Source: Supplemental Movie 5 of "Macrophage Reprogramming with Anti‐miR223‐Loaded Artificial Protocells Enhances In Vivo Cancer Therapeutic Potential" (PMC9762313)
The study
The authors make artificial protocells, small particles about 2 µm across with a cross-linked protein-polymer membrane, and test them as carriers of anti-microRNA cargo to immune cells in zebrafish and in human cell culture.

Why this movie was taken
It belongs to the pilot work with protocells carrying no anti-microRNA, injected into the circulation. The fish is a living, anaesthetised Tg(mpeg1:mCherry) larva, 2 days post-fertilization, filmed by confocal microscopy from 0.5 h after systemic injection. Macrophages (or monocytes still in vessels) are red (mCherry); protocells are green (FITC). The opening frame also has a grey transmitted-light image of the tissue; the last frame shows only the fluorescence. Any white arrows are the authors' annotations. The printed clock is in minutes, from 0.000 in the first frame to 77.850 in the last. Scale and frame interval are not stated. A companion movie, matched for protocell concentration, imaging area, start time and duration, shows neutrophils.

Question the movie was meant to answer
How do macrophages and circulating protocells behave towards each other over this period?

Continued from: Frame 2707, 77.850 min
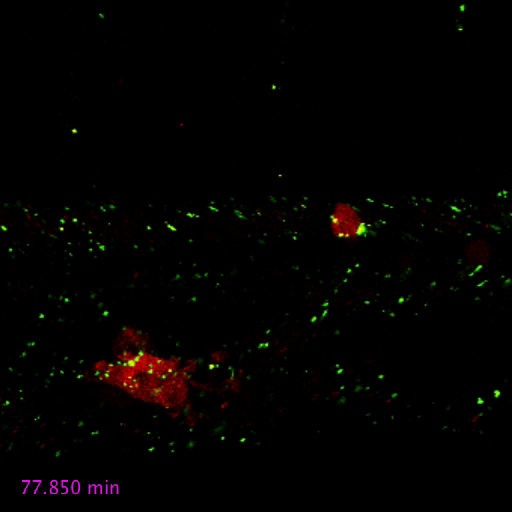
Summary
In what is probably the tail's haematopoietic region, blood keeps delivering protocells while macrophages probe, engulf and carry them. Three captures stand out. At 0.450–0.750 min a ventral macrophage curls a thin process around one stationary protocell, closes over it and draws it in by about 1.5 min. From 2.545 min the lower central macrophage spreads along a row of held protocells, overtakes several and pulls its body up behind them by about 4.2 min. At 75.450–76.950 min an artery-level macrophage reaches a tethered protocell, encloses it and carries it inward to 77.850 min. Between these events, protocells gather between touching macrophages from 10.940 min and move with the upper cell by 26.690 min, which keeps a load through 58.190 min. A bright newcomer brings protocells into this group at 41.690–44.690 min, but most of its signal fades by 51.440 min. A branched, nearly empty macrophage touches the group from 58.190 min and pulls onto it by 77.550 min. Protrusion is probably actin-driven and retraction actomyosin-driven. Protocells still circulate about 108 min after injection.

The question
Largely answered. Macrophages actively capture circulating protocells, one at a time or several in one reach, while others, including the earlier artery-level cell, gain almost none. The captured particles were stationary beforehand, so tethering probably precedes engulfment. Uptake rests on ordered enclosure and inward carriage, not overlap alone; for the last event the companion three-dimensional reconstruction shows the protocell inside the cell. Many other overlapping particles may still be on the surface. Protocell spots over macrophages are about twice the nearby density in the first 2 min and six to nine times it at 75–78 min. In the matched companion movie, spots over neutrophils stay about as dense as nearby ones, with only a few loaded cells, so macrophages capture far better. Free protocells in view do not clearly decline, so clearance is incomplete. Focus changes prevent a reliable uptake rate per cell, and macrophage activation cannot be judged here.

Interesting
1. Capture seems to begin with protocells that have already stopped moving: the arrowed particles hold their places before membrane reaches them. Endothelium or very thin macrophage processes could tether them. The stationarity is clear, the tether uncertain. Test with membrane-labelled macrophages plus an endothelial reporter, three-dimensional imaging and altered flow.

2. Macrophages gather and remain around a loaded cell (41.690–77.850 min), one with little load of its own. They may respond to signals from it, probe its cargo or share a favoured niche. The gathering is clear; recruitment is a guess. Compare convergence in vehicle-injected fish and with inert beads, then block candidate chemokines.

3. The newcomer's protocell dots fall from about twelve to seven within 0.75 min as it rounds, then to three by 51.440 min. Focus loss or release suits the sudden drop; acidic quenching of FITC or degradation could explain the slower loss; confidence is low. Use z-stacks and protocells carrying FITC plus a pH-insensitive dye, with a phagolysosome marker and acidification blocked.

